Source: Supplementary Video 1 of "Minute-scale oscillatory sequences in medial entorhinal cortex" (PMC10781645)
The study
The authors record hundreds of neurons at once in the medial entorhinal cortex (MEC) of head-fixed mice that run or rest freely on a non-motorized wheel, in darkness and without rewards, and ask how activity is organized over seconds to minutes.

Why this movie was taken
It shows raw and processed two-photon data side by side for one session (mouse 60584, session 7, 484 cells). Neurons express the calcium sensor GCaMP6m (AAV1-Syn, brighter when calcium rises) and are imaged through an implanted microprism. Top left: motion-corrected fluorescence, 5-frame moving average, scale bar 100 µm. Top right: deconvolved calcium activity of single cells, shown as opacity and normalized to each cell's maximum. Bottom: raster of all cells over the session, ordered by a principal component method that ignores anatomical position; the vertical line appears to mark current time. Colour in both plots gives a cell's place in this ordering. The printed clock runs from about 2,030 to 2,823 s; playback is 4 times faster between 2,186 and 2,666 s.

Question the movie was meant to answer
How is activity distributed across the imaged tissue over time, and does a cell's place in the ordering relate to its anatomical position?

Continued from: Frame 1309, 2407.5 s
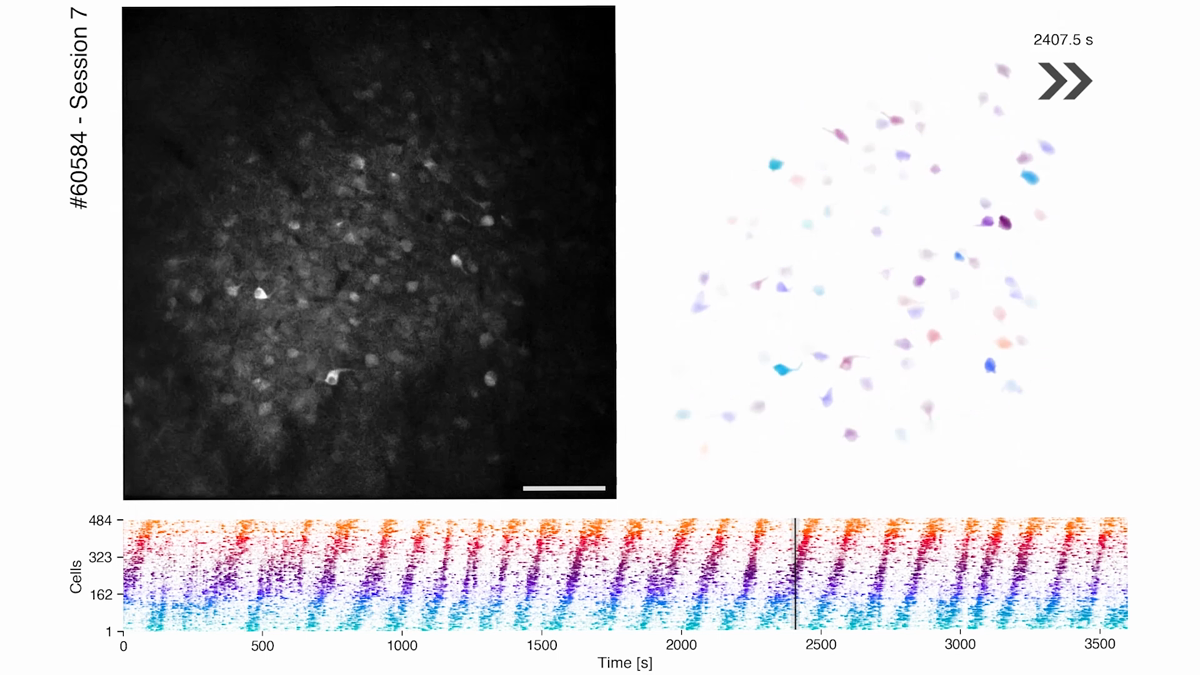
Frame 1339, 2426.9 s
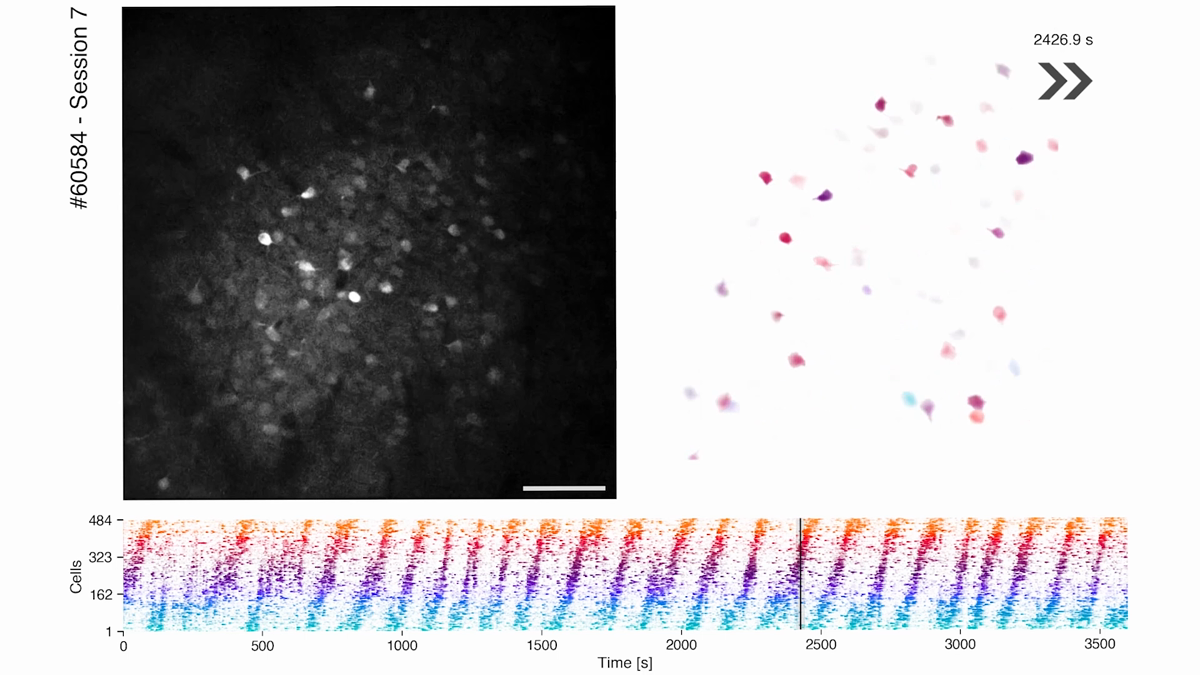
The network has broken out of its stall and climbed from mixed middle-ranked activity into upper-middle ranks within about 19 s. Lower-middle activity faded after 2414 s, upper-middle cells strengthened through 2420 s, and fewer but more rank-consistent neurons are active now. The highest of them border on the late group, but the late group as a whole has not yet taken over. Whatever held the sequence back has probably lifted, letting drive pass quickly to the next ranks.

One central neighbourhood shows the handover locally. A lower-middle cell fired near 2411 s, higher-ranked neighbours by 2414 s, and a cell touching the first became brightest only near 2420 s. Neurons in contact can thus fire about 10 s apart. That last cell remains bright with little deconvolved activity, probably as calcium clears.

Bright somata later appeared to one side of this cluster, resembling spread, but strong deconvolved activity also lies at the opposite side and lower edge, so no single front explains it. An early cell fired out of turn near 2424 s and is already fading.

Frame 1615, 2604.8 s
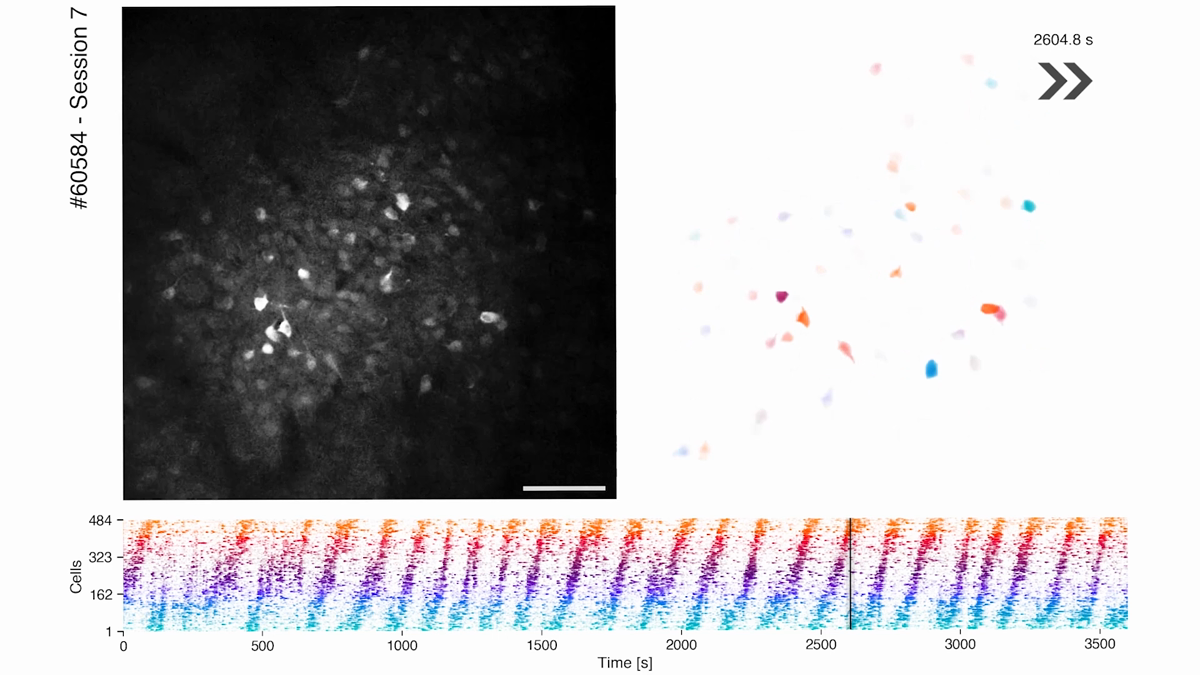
The network has completed another cycle and is handing over again: late cells fire strongly alongside a few early and lower-middle cells, much as they did at 2456 s. Late activity peaked about 150 s apart in the two handovers. In the earlier one, early cells overtook late ones near 2480 s and led to about 2500 s; activity was then sparse at 2514 s, with lower-middle cells leading. Middle cells joined by 2543 s, middle and upper-middle cells led from about 2560 to 2576 s, and the late ranks followed. The last part of the climb was the quickest, as expected if recruitment runs more easily once excitability has recovered.

Neighbourhoods recur with phase. The lower-central cluster now bright was also bright at 2456 s, so individual cells probably reappear at similar phases even though each fires sparsely. Its strongest members share late or upper-middle ranks, as does a touching lateral pair, which allows some local similarity. Yet late cells also lie far away, and no front crosses the field.

The early-ranked cell with a long process fired strongly at 2514 s, just after its group's phase, then again at 2576 s, far out of turn among higher-ranked cells, before dimming.

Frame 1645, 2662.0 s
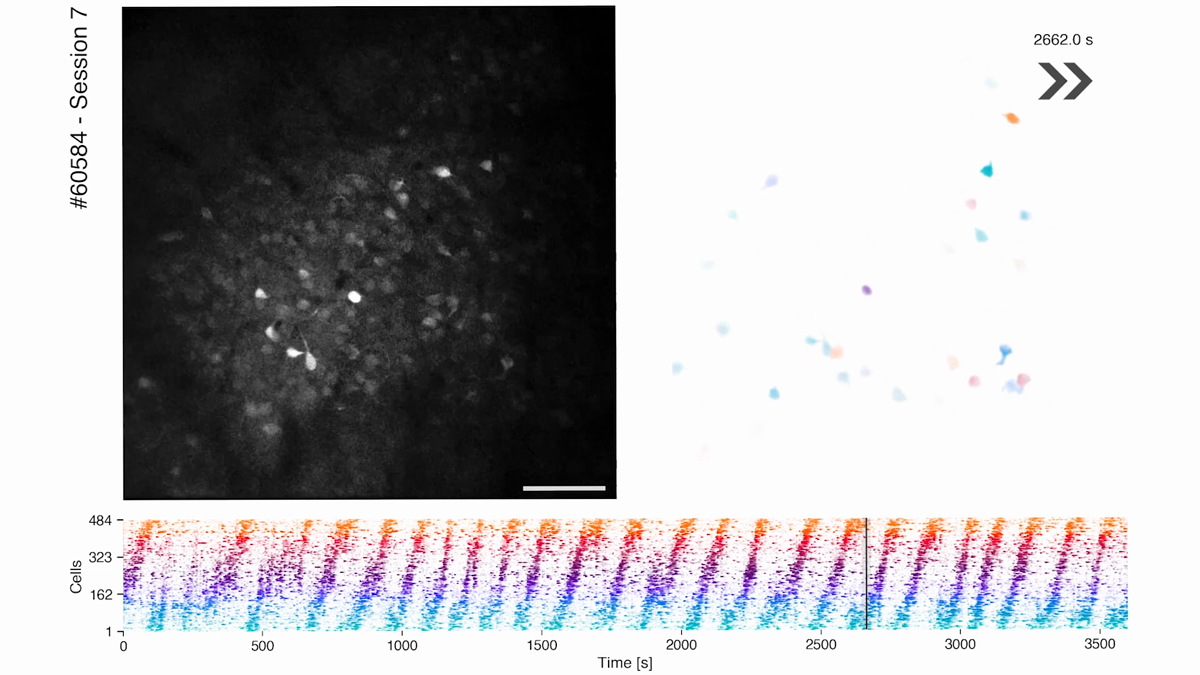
The network started its next cycle with a broad burst of activity, then fell back slowly to a sparse, early-ranked state instead of climbing. By 2608 s early cells had joined the late ones across most of the field, and both groups still fired at 2614 s. The movie leaves out the next 41 s, but the raster shows early and late groups overlapping through most of that gap and fading together, with the middle ranks nearly silent. At 2655 s activity was mostly weak and mixed in rank; it thinned further by 2659 s and remains low now, with early cells the largest group. About 57 s have thus passed without the middle ranks taking over, a slow start to this cycle, probably because the drive to recruit the next ranks must rebuild.

An adjacent lower pair, bright by 2611 s, is bright again or still, but shows only weak deconvolved activity, so its brightness overstates its current firing.

A middle-ranked central cell flared within about 3 s, ahead of its group. Near the upper edge an early and a late cell fire close together, while weaker early cells lie far below, so the restart again shows no front.

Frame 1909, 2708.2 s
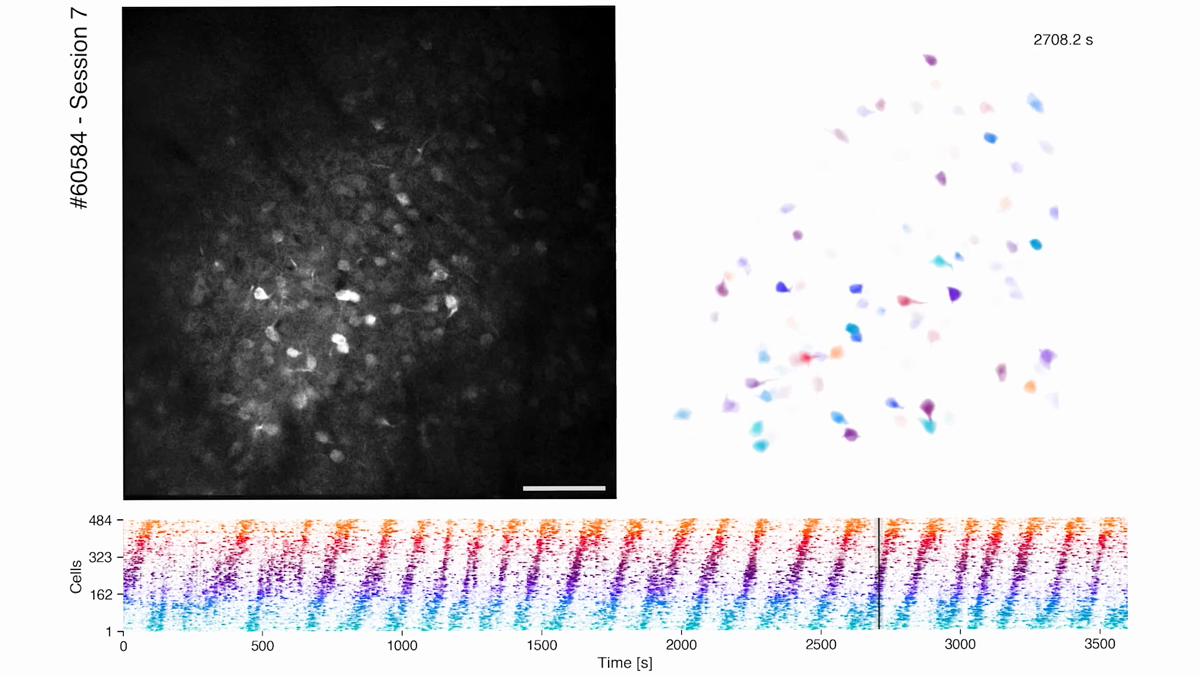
The network has begun the climb it failed to make earlier. Early cells fired again with a few late cells near 2673 s, and early and lower-middle cells spread across the field by 2679 s. Activity then thinned while shifting toward lower-middle and middle ranks by 2694–2701 s. The sequence can thus advance even while few neurons fire strongly.

By 2708 s, many more cells are active: lower-middle and middle neurons alongside early cells and a few late ones. This mixed-rank burst suggests a brief shared input or arousal change superimposed on the slow sequence. The neuropil of the lower field also brightens, consistent with wider input there, although tissue movement could contribute.

A lower-middle or middle cell near the lower edge fired strongly near 2694 s, stayed bright at 2701 s with little deconvolved activity, then dimmed, as expected for clearing calcium. Two touching central cells now share early ranks, but cells of similar rank also fire far away, so local similarity still makes no map and no front is evident.

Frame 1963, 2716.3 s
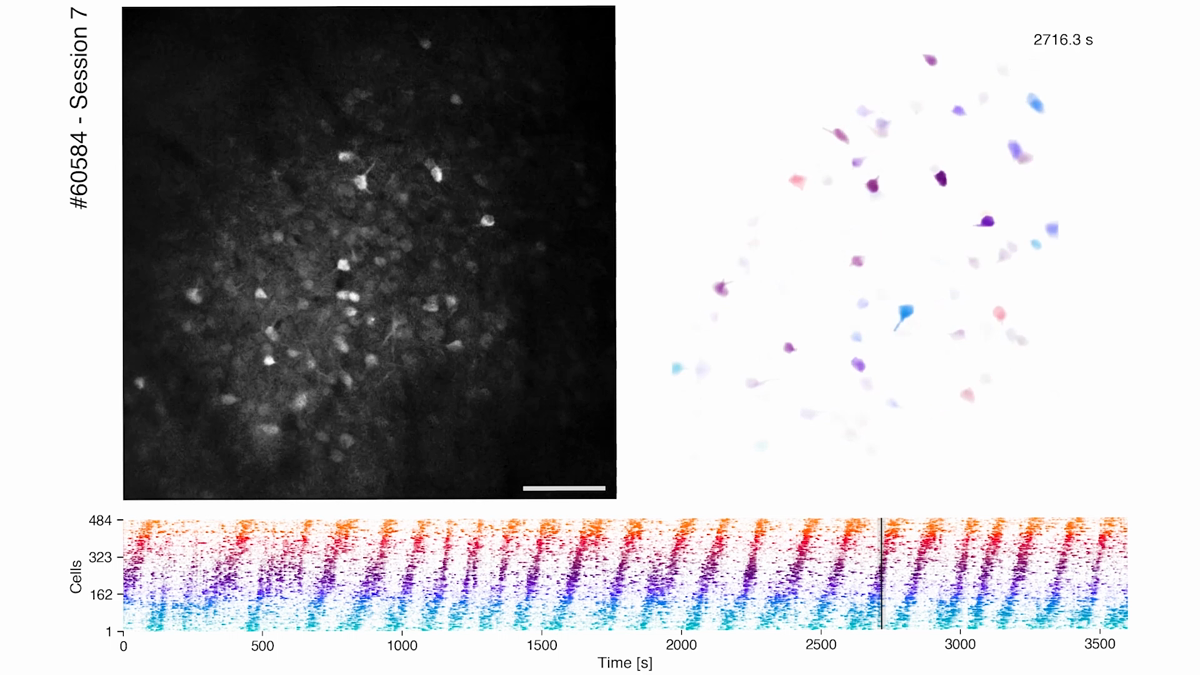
The network has shed its mixed-rank burst and moved into the middle of its sequence within about 8 s. Firing stayed broad until about 2710.6 s, then most early cells fell quiet, and middle and lower-middle neurons dominated from about 2712 s. The lower-field neuropil dimmed with the burst, which fits a brief shared input that has ended, leaving the slow drive to select the ranks. The early touching pair faded, while another central pair stays bright with little deconvolved activity, probably still clearing calcium.

The strongest firing is now in the upper field, but upper and lower cells were active together at 2710.6 s, so this is not a wave arriving. Middle-ranked upper neurons instead took turns: one central cell by 2712 s, then two lateral ones by 2715.5 s, then one back beside the first.

An early cell with a long process fires out of turn. Its calcium signal is still modest, because deconvolved activity is scaled to each cell's own maximum.

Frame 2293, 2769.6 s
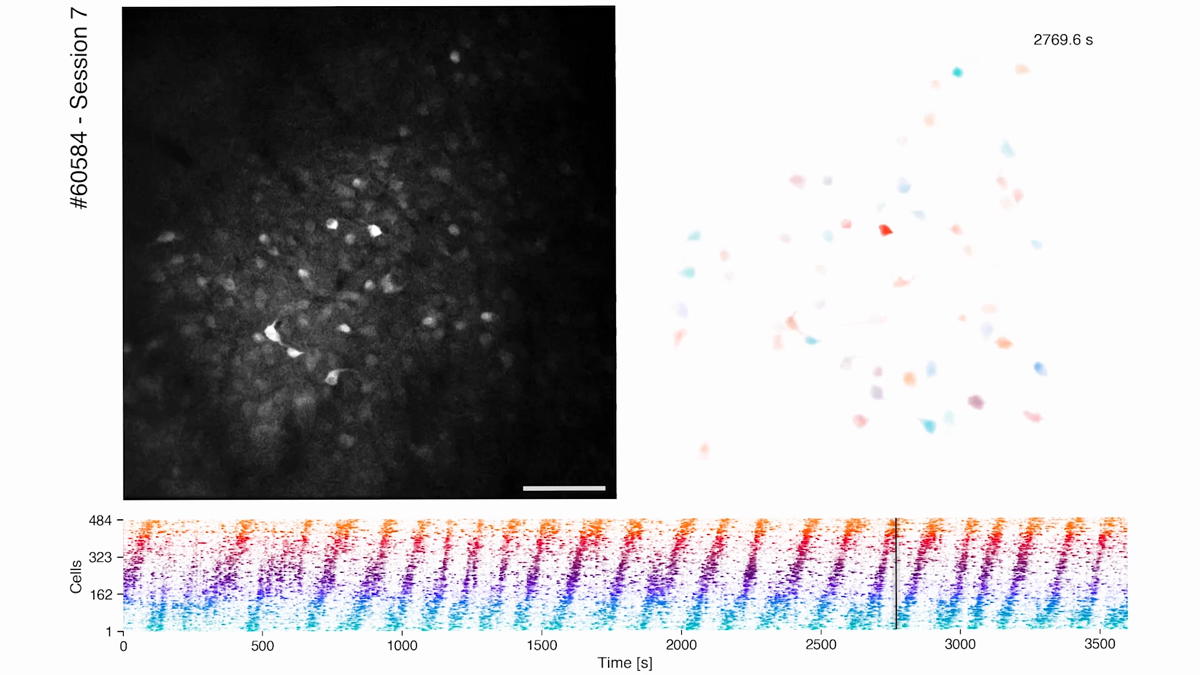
The network has climbed through its upper ranks to the end of the cycle and is handing over again. Upper-middle cells fired weakly at 2725 s, higher ranks led from 2734 to 2743 s, and late cells dominated at 2752–2761 s. Most activity is now weak, with early cells scattered among the late ones. This overlap follows the one near 2605–2614 s by roughly 150 s, and the quick climb again contrasts with the cycle's hesitant start, as expected if recruitment runs easily once the drive has recovered.

Lower-central neurons with filled processes flared at 2734 s. In that neighbourhood, a touching late-ranked pair fired near 2761 s; somata there remain bright with little deconvolved activity, probably while calcium clears. Such neighbours may share input as well as similar ranks.

The first strong early cells fired near the centre at 2752 s and the lower edge at 2761 s; early cells now fire at both upper and lower edges. The new cycle thus restarts at separate sites rather than from one front.

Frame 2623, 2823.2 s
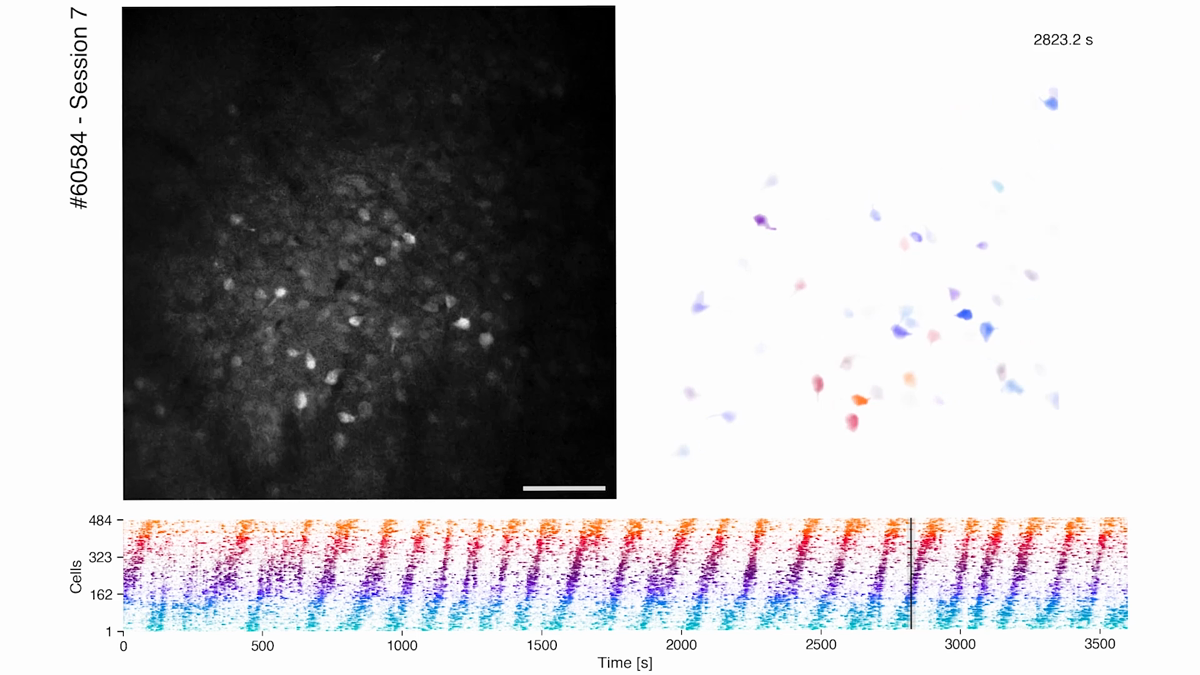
The network has completed the handover, passed through another lull and begun recruiting the lower-middle and middle ranks. Early and late cells fired together near 2779 s, but only a few mostly early cells were strongly active at 2788 s. Lower-middle cells took over by about 2805 s and are now joined by middle ones. The first third of this cycle took about 40 s, roughly half as long as the previous one, so a hesitant start is not a fixed feature.

Two adjacent lower-central early cells fired strongly about 18 s apart, so neighbours of similar rank can still take turns.

Near 2805 s, several lower-middle cells fired together within a lateral patch, the clearest local grouping in this interval. Yet a similar-ranked cell fired at the far upper edge, and now such ranks span the field; two patch members have fired strongly again. Three lower-central neighbours of upper or late rank also fire out of turn, perhaps through shared input.

Across the recorded cycles, similar ranks sometimes cluster briefly, but the sampled moments show no consistent travelling front: the sequence runs mainly through intermixed neurons.

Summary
Medial entorhinal neurons form a recurrent network. Here GCaMP6m and deconvolution show their activity passing through a slow, repeating sequence, from early- to late-ranked cells. Between 2030 and 2823 s, the network completed about five cycles and began another. Early and late groups overlapped at handovers near 2030, 2140–2166, 2275–2300, 2456–2490, 2605–2650 and 2760–2790 s. Late activity peaked every 130–180 s, close to the session's median of about 140 s.

Most handovers were followed by a lull, clearest near 2194, 2657 and 2788 s. The climb was uneven: it stalled in low ranks after 2314 s, reached upper-middle ranks by 2427 s, then late ranks by about 2445 s. Individual neurons fired briefly, sparsely and sometimes out of turn, so order belonged to the population more than to any single cell.

Such timing greatly exceeds synaptic delays and calcium decay. Recurrent interactions, which between stellate cells run through interneurons (PMC5659260), combined with slow adaptation, or changing neuromodulation, could set it, but none was measured. With no wheel or arousal trace shown, behavioural influence remains open.

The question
In this session, activity is sparse and moves between scattered neurons, and position in the ordering shows no detectable relation to anatomical position. At 2140.5 s late cells span the field with early cells among them; at 2823.2 s lower-middle and middle cells are similarly dispersed. Over about 470 cells, with rank read from the display, neighbours 10–50 µm apart differed in rank as much as shuffled or distant cells (about 120 of a possible 242), and position explained under 1% of rank. No consistent front appeared. Within single cycles, position explained 1–4% of firing phase, slightly above shuffled data in four of five, so a weak spatial bias remains possible, like the one-sided moments (2029.8 and 2391 s) and the lateral patch (2805 s). Settling that needs the original traces and several sessions.

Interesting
1. The five completed cycles spent longer in their first third than their last (for example 83 against 50 s after 2610 s). Recovery from adaptation or low arousal could delay the start. Yet across the session's raster this held in only 13 of 21 cycles, so I doubt it is a general rule. Measure progression speed by phase across sessions, with pupil and wheel recordings, then perturb neuromodulatory input.

2. Neighbours of different rank sometimes brighten together (2147 and 2294 s), and mixed-rank bursts near 2113 and 2708 s accompanied brighter lower-field neuropil, by roughly a quarter at 2708 s. Shared input may ride on the slow sequence. Confidence is low to moderate, since movement or neuropil contamination could contribute. Test with stricter signal separation, a calcium-insensitive reference and imaging of input axons.

3. Some neurons fire both out of turn and in their usual phase, such as the lower-edge cell, outside its group's volley at 2265 and 2313.8 s but with it near 2359 and 2695 s. They may combine sequence drive with separate inputs. I am fairly confident of the variability. Quantify each cell's phase locking, then compare it with cell type and spatial tuning.

